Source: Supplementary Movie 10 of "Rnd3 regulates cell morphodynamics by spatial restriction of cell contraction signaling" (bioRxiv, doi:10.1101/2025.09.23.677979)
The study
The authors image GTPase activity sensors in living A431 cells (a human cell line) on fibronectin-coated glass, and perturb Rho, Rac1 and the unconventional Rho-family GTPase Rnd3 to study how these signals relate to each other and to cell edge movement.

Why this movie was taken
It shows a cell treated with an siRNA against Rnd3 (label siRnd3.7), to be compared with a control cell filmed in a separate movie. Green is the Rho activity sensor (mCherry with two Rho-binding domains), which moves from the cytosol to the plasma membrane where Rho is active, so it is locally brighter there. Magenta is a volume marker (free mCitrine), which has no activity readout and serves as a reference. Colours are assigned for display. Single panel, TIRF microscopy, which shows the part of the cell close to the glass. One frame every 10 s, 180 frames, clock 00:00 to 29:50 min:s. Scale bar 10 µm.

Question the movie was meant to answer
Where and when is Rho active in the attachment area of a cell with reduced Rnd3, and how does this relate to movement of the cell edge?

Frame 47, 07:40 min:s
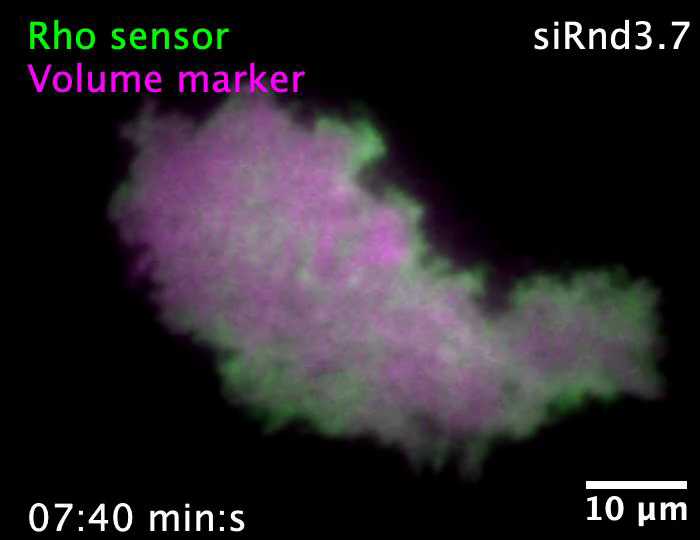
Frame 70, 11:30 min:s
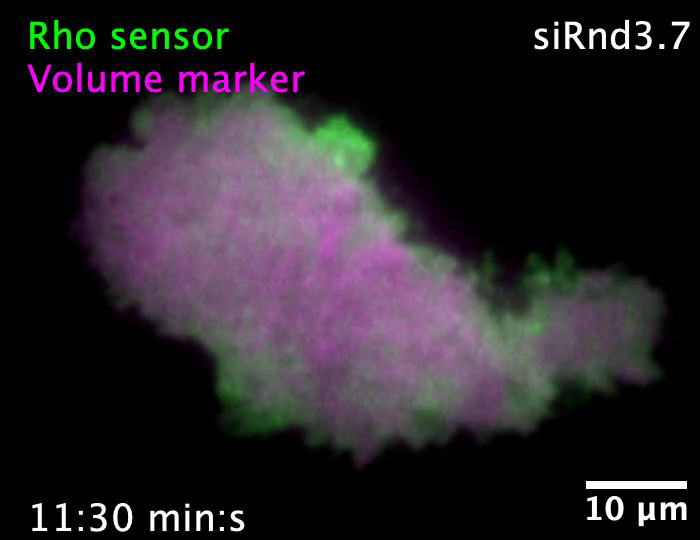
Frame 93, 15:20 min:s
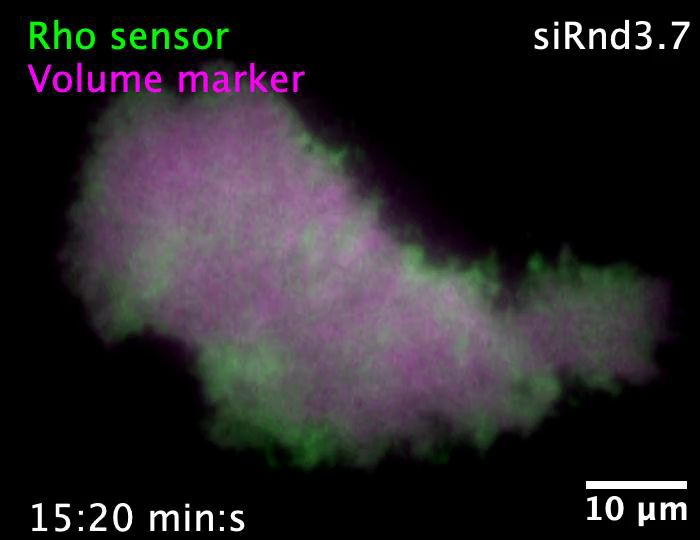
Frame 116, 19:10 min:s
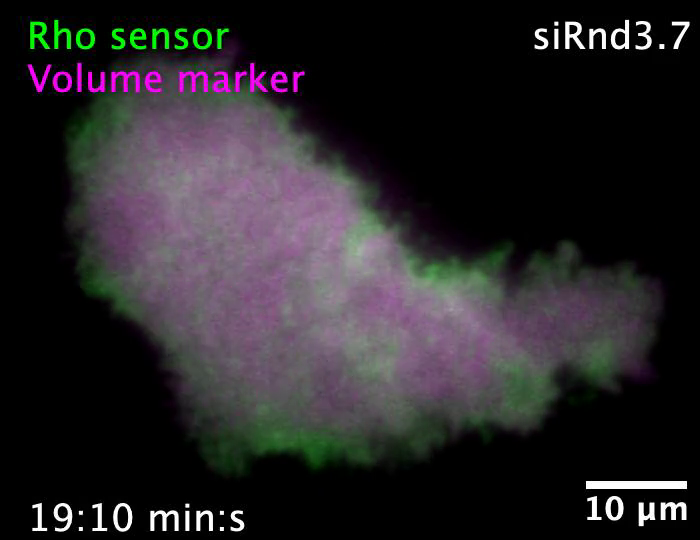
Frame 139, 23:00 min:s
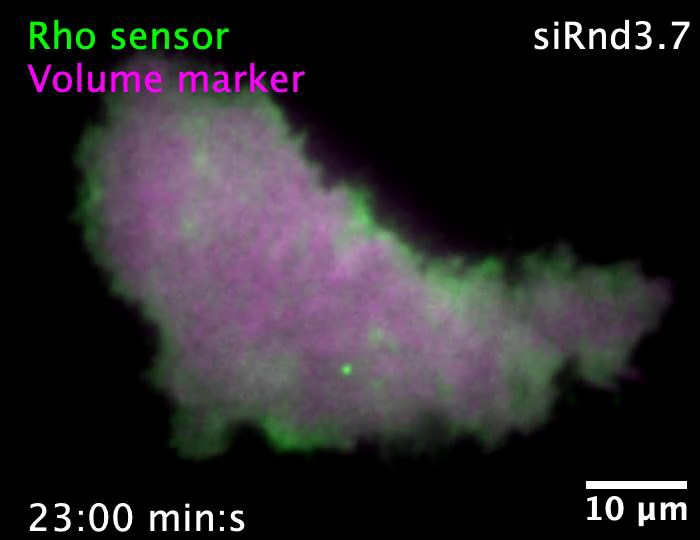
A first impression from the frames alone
Recurrent internal Rho pulses in the Rnd3-depleted cell that do not move the nearest edge. Frames: internal sensor patches rise and fade within tens of seconds while the outline barely changes (05:10, 13:20-13:30, 16:40, 18:40, 29:50). A change this fast without a matching volume-marker change is hard to explain by thickness. Established: GEF-H1 amplification with delayed myosin inhibition makes Rho pulses in other adherent cells, and Rnd3 can restrain Rho through p190RhoGAP. Inference: losing Rnd3 may lower the excitation threshold mainly away from the edge. The earlier comparison with one control cell, where internal pulses were much rarer, fits this but rests on one cell per condition.

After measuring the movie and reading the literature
Rho pulses inside Rnd3-depleted cell: already reported
In one cell with little Rnd3, brief flashes of the contraction signal Rho keep appearing under the middle of the cell; the source paper already reports this, and the added claim that the flashes leave the nearest edge still holds only for movements larger than about 0.15 µm on average.

The claim that interior pulses leave the edge still did not survive in full. With a null that keeps the clustering of pulses, 145 interior pulses show a slight inward shift of the edge, about 0.06 µm (p=0.007), and the 43 largest about 0.15 µm (p=0.005). When pulses are chosen on the sensor alone the shift disappears for the full set and is unclear for the largest (p=0.08). What remains is a bound: retractions above 0.3 µm follow 35 of 145 pulses, 24% against 22% by chance, and a mean retraction of 0.15 µm would have been detected.

The pulses themselves are real in this one cell. All six frames checked hold a peak of 0.37-0.59 ln units, 6.5-10.5 µm from the edge. Interior sensor variation is six times that of the volume marker (0.104 vs 0.017) and almost uncorrelated with it, so thickness and focus are poor explanations. Correlation vanishes by 12 µm, so it is not flicker. The pulses are irregular: troughs are nearly as common as peaks and the rhythm is weak.

The one control cell pulses less: 4 large peaks against 114 at matched noise. It is not silent; 23 interior sensor peaks exceed 0.2 where its volume marker has none. Its sensor is about five times dimmer in Fig. 6c, and the populations in Fig. 6d,e overlap. No second knockdown cell confirmed the pulses; Movie 1 was too short.

The source paper reports the core result: central Rho pulses after Rnd3 knockdown, with two siRNAs and >26 cells per condition. It offers the same explanation, Lbc-GEF amplification and delayed myosin inhibition held down by Rnd3, building on U2OS work (PMC7710677). Rnd3 release lowers Rho in knockdown cells but not detectably when endogenous Rnd3 is present. Cause at population level therefore rests on the paper. The GEF/myosin and p190RhoGAP steps, a non-binding sensor and pulse rescue are untested here.

At the margin, the control cell's pulses coincide with small retractions (63 of 158, 23% by chance) and the knockdown cell's hardly do (24 of 212, 7% by chance). Outline noise differs 2.6-fold between the movies and could explain this. I found no pulse-triggered edge analysis in the paper; that is the only new element, and it is a bound from one cell.

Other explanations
1) Thickness, focus or membrane approach: volume SD 0.017 vs sensor 0.104, per-pixel correlation 0.08; about 3%. 
2) Flicker: no correlation beyond 12 µm; about 1%. 
3) Sensor expression or noise difference between the two cells: Fig. 6c is near 800 a.u. (control) and 4000 (knockdown). The contrast survives noise matching, but an effect of expression or background on contrast size is not excluded; about 20%. 
4) Cell-to-cell variation: Fig. 6d,e overlap widely, so this pair exaggerates the average difference. 
5) siRNA off-target: two siRNAs agree; about 7%. 
6) Indirect effect of smaller adhesion area or higher tension (Fig. 5b,c): not excluded; about 15%. 
For the edge part: pulses may cause a small retraction hidden by outline jitter (0.18 µm SD per frame). Possible (p=0.005-0.007 on the ratio, absent or unclear on sensor alone).

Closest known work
Nearest: the source preprint 10.1101/2025.09.23.677979 (opened): same movie, same pulses, same interpretation. Left as new: only a pulse-triggered upper bound on edge movement, in one cell. PMC7710677 Kamps 2020 (opened in passages): Rho pulses in U2OS attachment area, irregular or oscillatory with GEF-H1 level; different cells, no Rnd3 in the passages returned. PMC10724141 Nanda 2023 (opened in passages): A431 Rac/Rho protrusion-retraction cycles; no Rnd3 knockdown found there. PMC2928299 and PMC3939360 (search entries only): Rnd3 antagonism of RhoA through Syx or p190RhoGAP. Graessl 2017 was not found by search and not read.

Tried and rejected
Sensor+volume outline: bright marginal pulses shifted it by about 0.2 µm for one frame; replaced by volume-only outline. Random-time null for the edge test: ignores clustering of events and locations; replaced by shifted event trains, which weakened the no-movement claim. Peaks >0.10-0.15 for comparing cells: noise-dominated in control (102 volume-marker peaks at 0.10). Alternation of the cell's two ends: r=-0.13, not significant. Movie 1 as pulse rescue: inconclusive. Regular oscillator: weak autocorrelation. Slow edge correlation: marginal sensor vs edge velocity r=-0.20 with a broad optimum (-0.17 to -0.20 over 20-120 s after velocity), interior -0.07; in the control it is positive (0.05-0.17), opposite to the expected sign, so no lag is claimed. Statement in my first draft that brief marginal pulses never move the edge: withdrawn (control -0.194 vs +0.024 µm, 0 of 400 null draws as low).

